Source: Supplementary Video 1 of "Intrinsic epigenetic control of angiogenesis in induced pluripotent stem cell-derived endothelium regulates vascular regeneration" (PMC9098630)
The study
The authors compare endothelial cells made from human induced pluripotent stem cells (iECs) with human umbilical vein endothelial cells (HUVECs), testing sprouting, metabolism, migration and response to the growth factor VEGF.

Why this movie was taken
It is part of the migration assay. iECs from the C1-2 line, untreated with inhibitors, were seeded in VEGF-free medium in a PDMS device and left 15–20 min to attach. The top well then received medium with VEGF and the other wells medium without it, giving a gradient along the channels. A companion video shows iECs without the gradient. Single panel, transmitted light, no fluorescent marker described; cells lie in the area below, the vertical bars are the channels, and the top chamber is above. Channels are 10 µm wide, 10 µm high and 200 µm long. Imaged every 10 min for 12 h (73 frames); no clock or scale bar seen in the two frames checked. The gradient condition is taken from the supplement and file order, not from a label in the frames.

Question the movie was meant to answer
How do iECs behave at and in the channels over time when a VEGF gradient is present?

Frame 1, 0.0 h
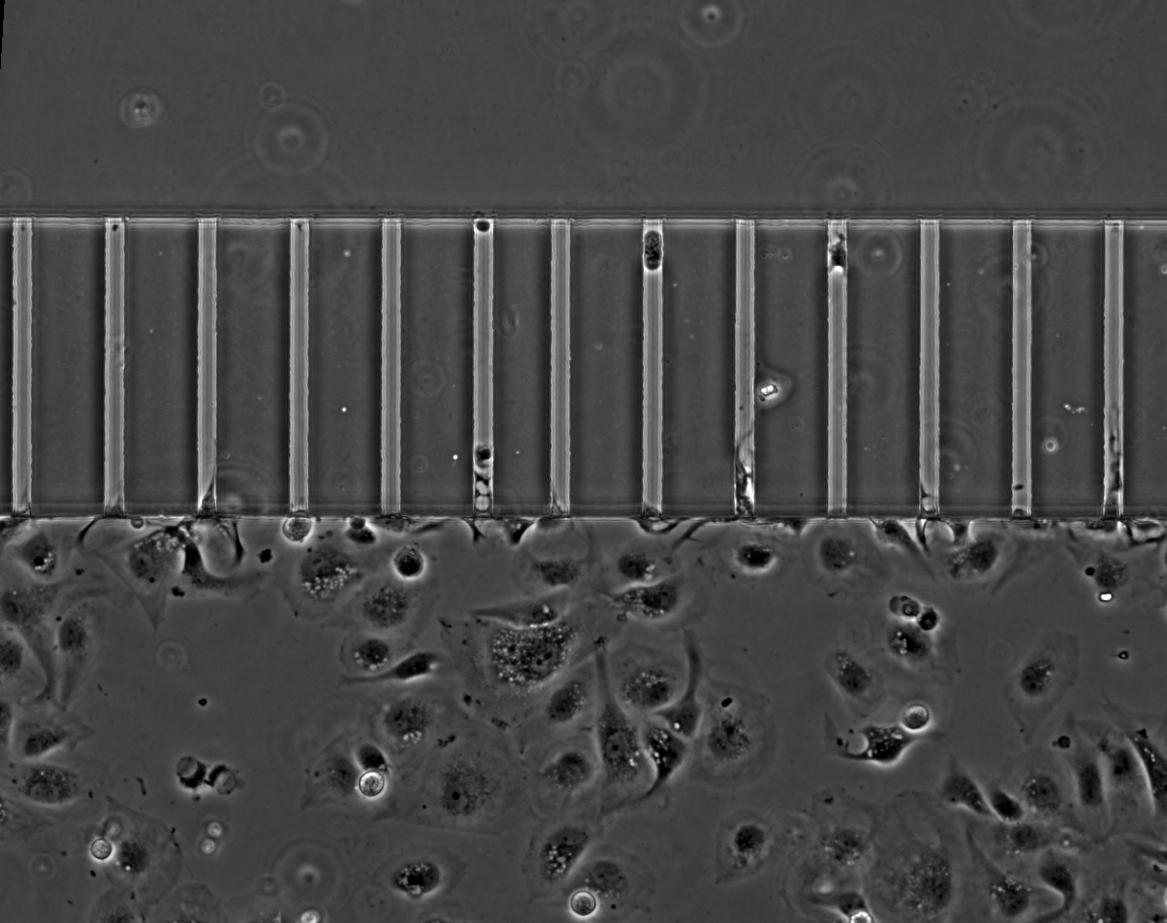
The system is a population of human iPSC-derived endothelial cells facing narrow tunnels with VEGF at the far end. In endothelial cells generally, VEGF binds VEGFR2 and, through PI3K and Rac/Cdc42, promotes actin-driven protrusion. Integrins grip the substrate and myosin pulls the rear forward; a gradient can bias this cycle up the slope. Each 10 µm square channel is much narrower than a spread cell, so entry requires the cell to reshape its body and probably squeeze its nucleus. The experiment asks whether cells enter, keep direction and cross. Because walls alone can guide migration, the no-gradient companion is needed to credit VEGF.

The cells are already adherent and mostly subconfluent. Many have thin, broad lamellae around a granular centre containing the nucleus and vesicles, while others are elongated with tapered processes, so shapes vary and no shared orientation toward the channels is evident. A few round, refractile cells are probably loosely attached, dividing or dying.

Cells line the channel entrances, and some already extend processes or bodies into the lower ends. Dark, compact bodies near the far ends of three channels may be cells or debris carried in during seeding; their presence now cannot be counted as VEGF-driven migration. The far chamber contains no clearly spread cells.

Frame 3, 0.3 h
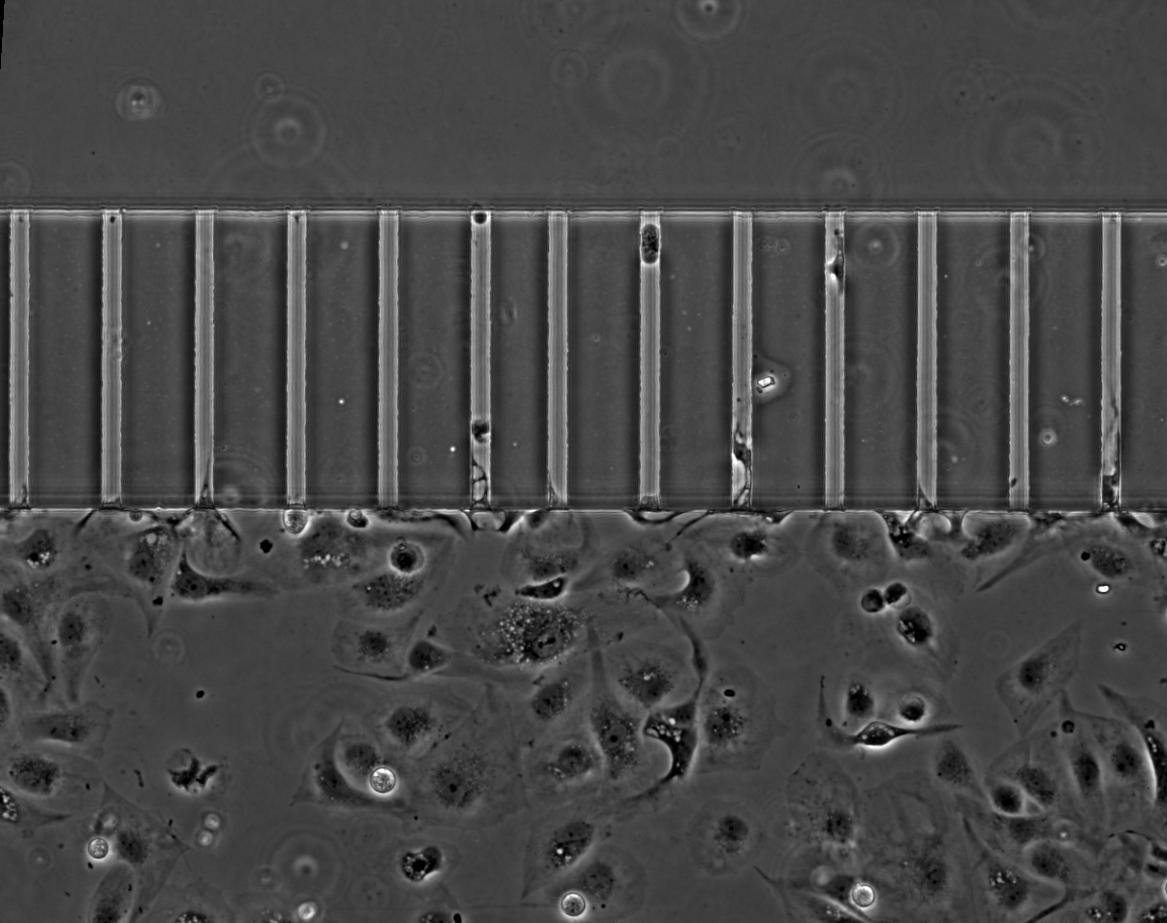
The iECs are actively remodelling, and a few are already advancing inside the channels, but the population shows no common direction yet. Measured against the channel length, a dark cell body in one lower channel end advances roughly 10 µm in 20 minutes. In another, the dense body shifts inward behind a thin process, consistent with actin extending the front while myosin brings the body forward. Other cells only probe the entrances with pointed extensions.

Near the VEGF side, one of the ambiguous compact bodies stretches along its channel, with its thick part slightly closer to the cell chamber, so it is probably a living cell and not debris. The other two hardly change.

In the open area, one cell lengthens a curved process toward the channels while another, near the entrances, pulls back and elongates sideways. This mix fits exploratory, adhesion-dependent motility; VEGF steering cannot yet be separated from guidance by the walls.

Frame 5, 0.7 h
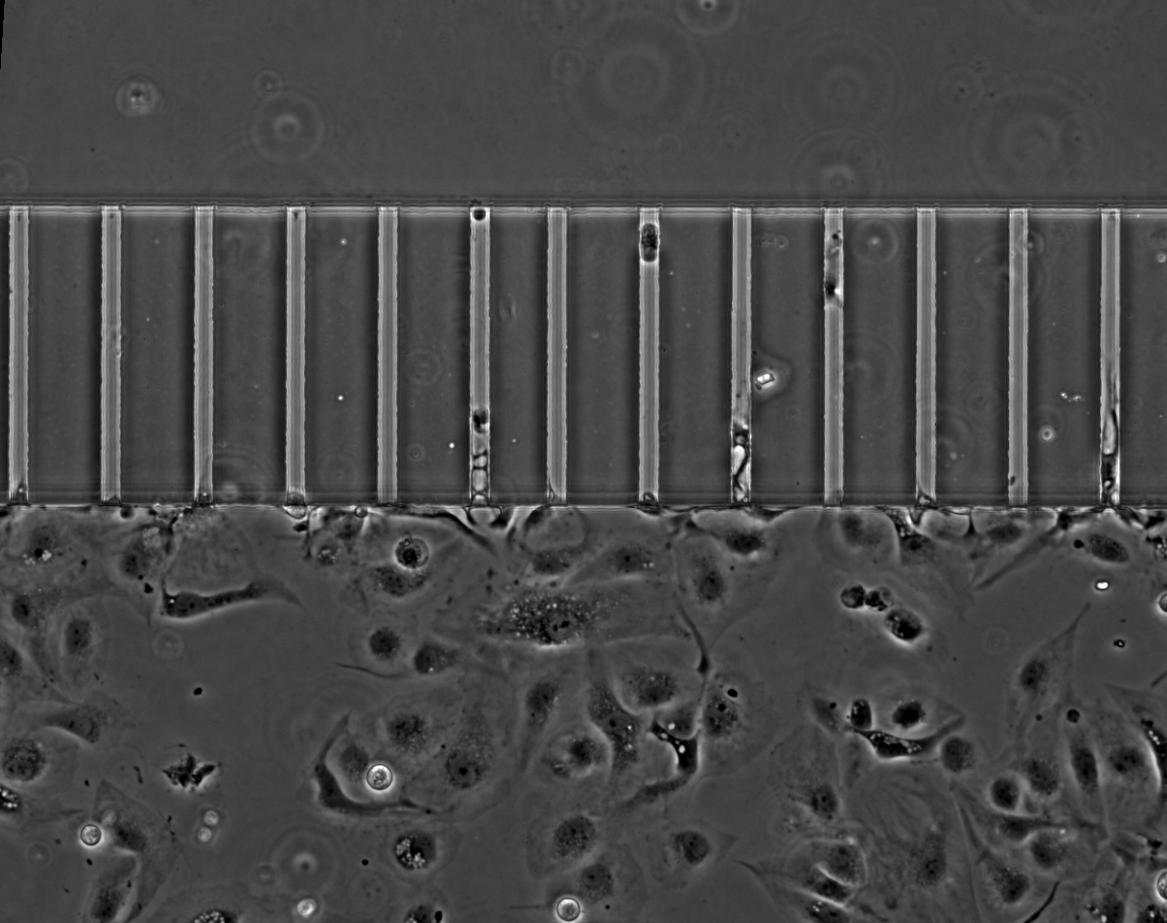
The iECs already in the channels are elongating and creeping on, but confinement does not yet produce uniform travel toward VEGF. Measured relative to the channel, the leading dark body in one tunnel advances only about 5 µm in 20 minutes, roughly half its earlier pace. In the channel at the far right, the cell extends its thin front while its dense rear stays near the entrance, as expected if protrusion outruns the pulling forward of the body. At another entrance a pointed process withdraws, so probing does not commit a cell to entry.

The cell near the VEGF side shifts its thick body about 15 µm back toward the cell chamber, against the intended gradient. This supports its being alive and shows that wall-guided motion can go either way. The other two compact bodies stay put.

In the open area, the long curved process that had lengthened now shortens, while a neighbour spreads and the large granular cell stretches sideways. Polarity is still short-lived and not visibly aligned with the channels.

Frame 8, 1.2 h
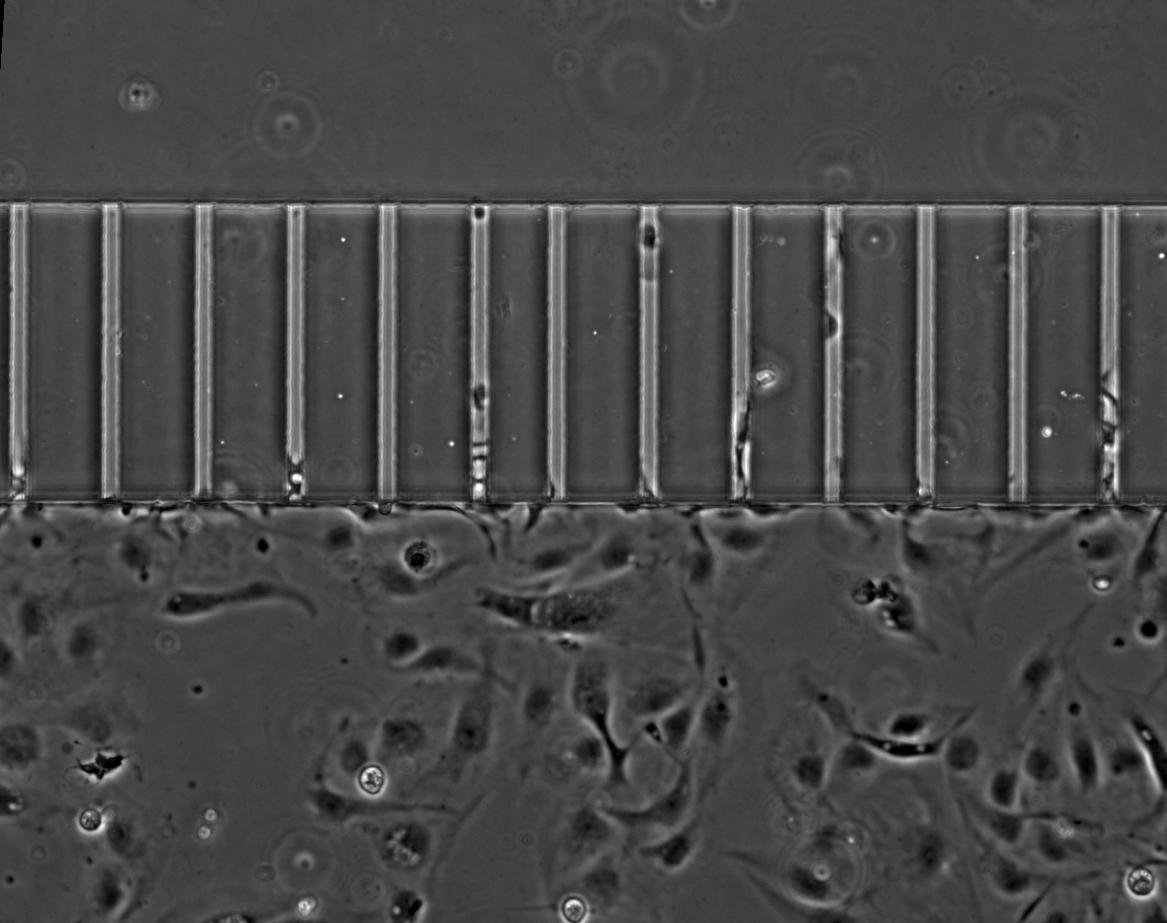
The iECs are now committing to confinement in more channels. Cells at two entrances on the left push roughly 20 µm into tunnels where they had barely crossed the mouth, probably by forcing actin-rich fronts inward before their bodies follow. The leading dark body moves another 10–15 µm in 30 minutes, so its earlier slowing was not an arrest. In the far-right channel, the dense rear moves up while the thin front slips back slightly, consistent with myosin contraction pulling the body after protrusion.

Near the VEGF side, the mobile cell shifts its thick part a further 25–30 µm toward the cell chamber, leaving a thin trailing portion. Its persistent travel against the intended gradient strengthens the case for wall guidance. A second compact body, previously static, now puts out a pale, smooth, round-ended extension of about 15 µm in the same direction while its dark core stays put. That shape suggests a membrane bleb, so the cell could be injured or dying rather than starting to migrate.

In the open area, the large granular cell narrows and one cell pulls away from a neighbour, leaving a fine tether. These contractions show no shared direction.

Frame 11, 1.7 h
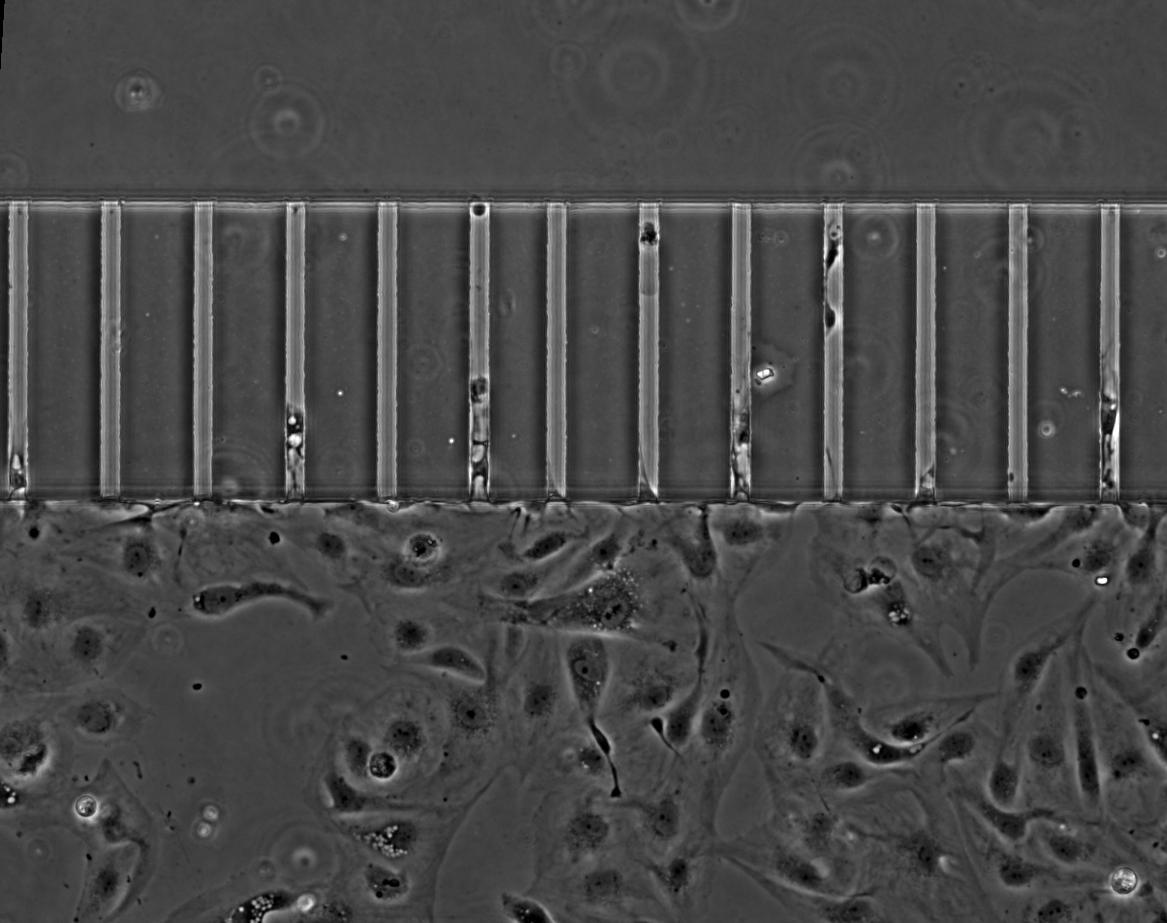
Entry into confinement continues, led now by one iEC on the left, whose front advances about 30 µm in 30 minutes, slowing toward the end. Its body and bright, rounded vesicle- or vacuole-like inclusions follow, so the whole cell is translocating and not merely probing. The former leader gains only about 5 µm, so pace varies from cell to cell. Pointed fronts also lengthen at several other entrances, probably actin-driven probing.

Near the VEGF side, the mobile cell advances a few micrometres more toward the cell chamber, then reverses: its lower dense part edges back about 10 µm while its upper part condenses into a second dark lump roughly 40 µm away. The cell is drawing itself into two compact masses, which ends its travel. In a neighbouring tunnel, the pale, round-ended extension of another compact body lengthens by about 10 µm around a stationary core, as a swelling bleb would. The third body stays put.

In the open area, the fine tether gives way late in the interval and the process straightens into a thin tail, consistent with tension on a failing contact. An elongated cell glides sideways to the channels, so direction is still not shared.

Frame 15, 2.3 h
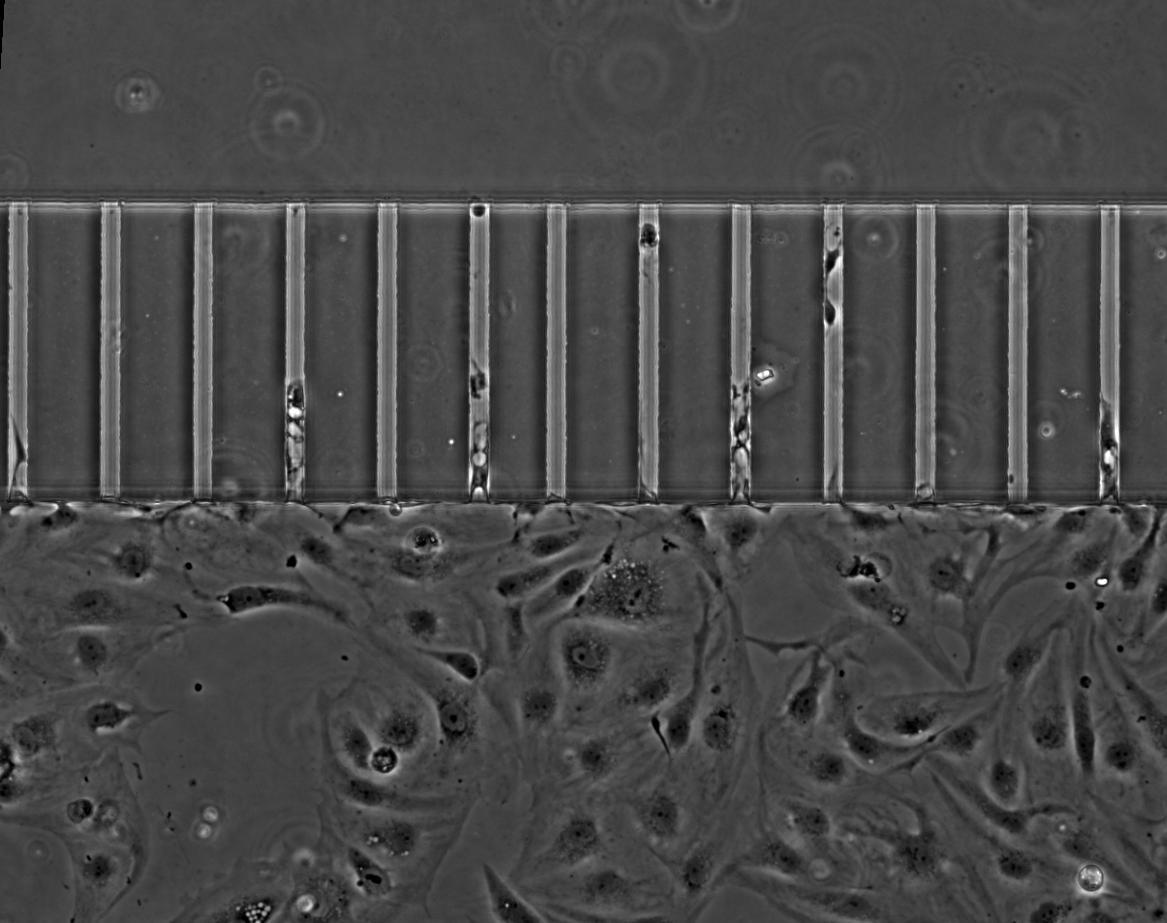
Confined migration splits further: two iECs press on while others withdraw, so being inside a tunnel does not fix direction. Over 40 minutes the left-hand leader carries its front and bright inclusions another 15–20 µm, probably myosin-driven body transport behind continued protrusion; the cell right of centre advances about 10 µm. The earlier leader's dark body surges about 10 µm by 2.0 h and then slips most of the way back.

In the far-right channel, the iEC steadily retracts its front and dense body about 20–25 µm toward the entrance, undoing earlier progress. Pointed fronts also shorten at several mouths, probably because adhesions fail to hold. In the leftmost channel, the dense contents drop back before a slender process extends about 20 µm.

Near the VEGF side, the cell in two dark lumps becomes almost motionless, and the neighbouring body's pale extension collapses within about 20 minutes, leaving small specks. A burst or deflated bleb on one and arrest of the other fit dying cells, though viability is not reported.

In the open area, the cell freed from its tether absorbs its tail and spreads, the granular cell loses its long process late, and the elongated cell keeps gliding sideways, rear tapering. A shared bias toward VEGF is still not evident.

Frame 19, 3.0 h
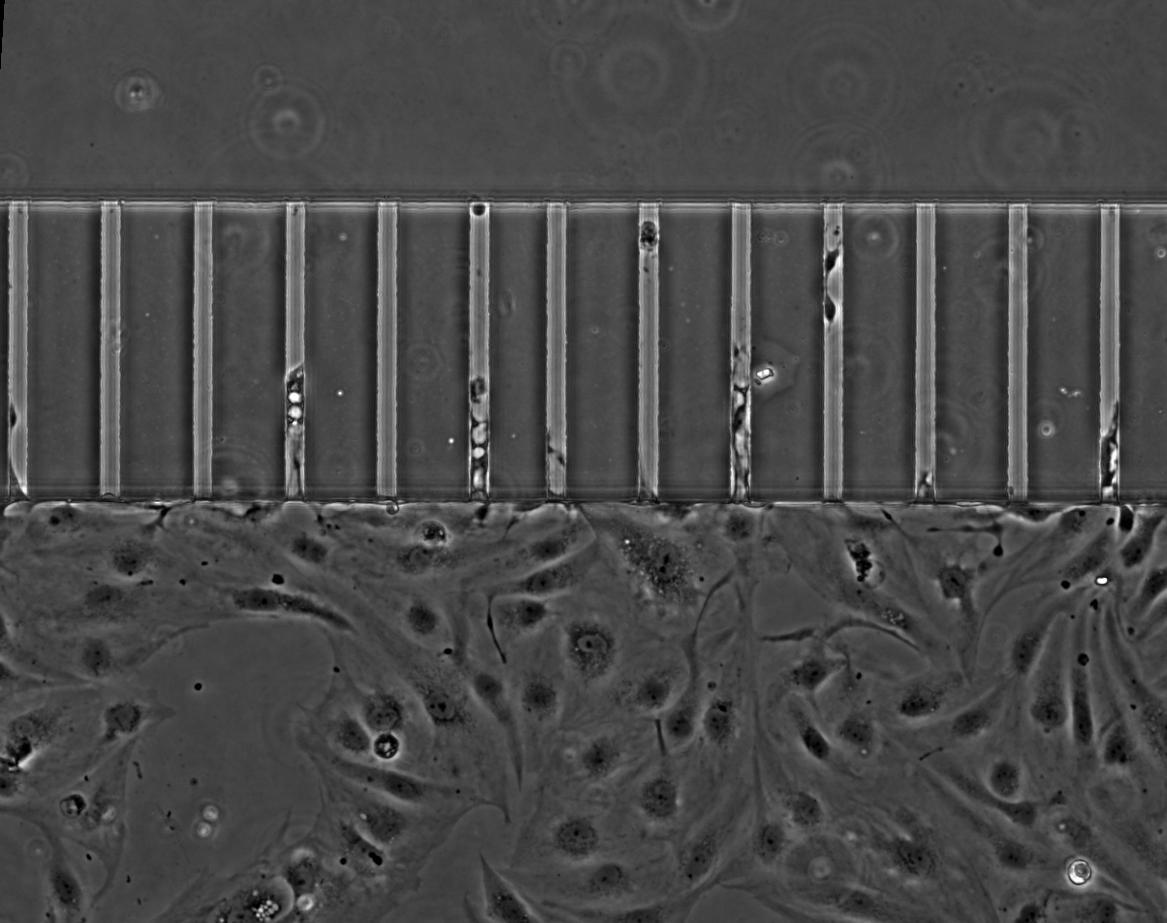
Channelward migration gains ground, with new entry and faster progress by one established iEC, though individual cells still differ. The cell right of centre pushes its front about 25 µm further in 40 minutes, with its inclusions following. The left-hand leader adds about 10 µm. In a tunnel near the middle, a pale front appears and reaches roughly 40 µm inside within the last 20 minutes, probably a rapid actin-driven protrusion, since no body is yet seen following it.

In the leftmost channel, dense contents have now moved up into the slender process, consistent with the body being pulled in after protrusion. The earlier leader stays stalled, its rounded inclusions more conspicuous and perhaps vacuoles. The far-right cell reshapes without net advance, so its retreat has paused, and the cell near the VEGF side barely moves.

In the open area, the granular cell shifts about 30 µm, partly toward the entrances, but a neighbour retracts its tail and extends a long process away from them. VEGF steering therefore remains unproven.

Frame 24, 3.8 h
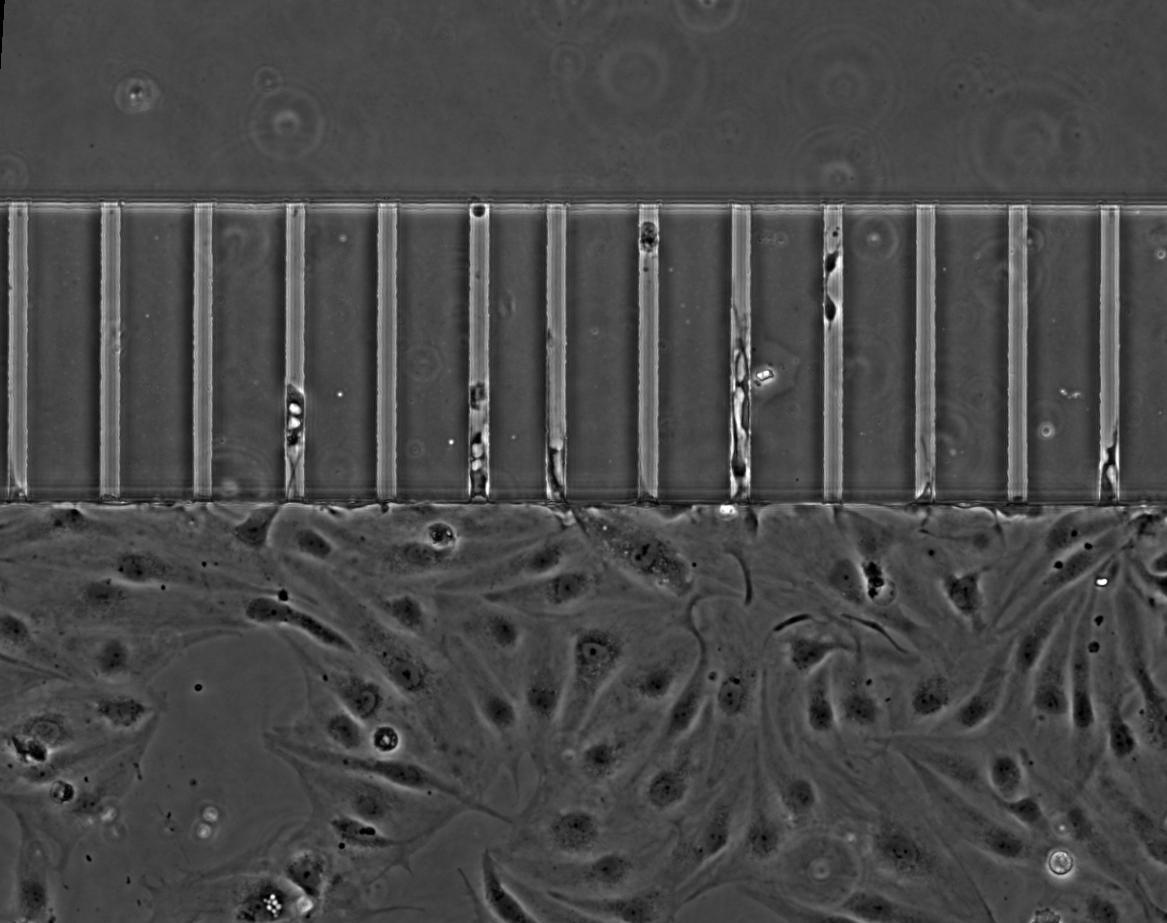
The iECs in the channels now diverge sharply, with two extending toward the VEGF side while at least three lose ground. In the tunnel near the middle, the pale front sends a thin process to roughly 110 µm inside, mostly in the first 30 minutes, and a dense body then gathers near the mouth, consistent with protrusion first and contraction after. The iEC right of centre pushes its tapered front about 25 µm further while its inclusions stretch lengthwise, so confinement and tension are probably deforming its interior.

The leftmost cell loses its earlier gain within 10 minutes, the kind of fast recoil expected if adhesions fail under myosin tension. The left-hand leader slips back about 12 µm and the far-right cell about 15 µm; the cell near the VEGF side barely moves.

In the open area, the large granular cell narrows and points toward the middle tunnel's mouth, so that process could even be its own. Its neighbours still lack a shared orientation, so VEGF steering remains unproven.

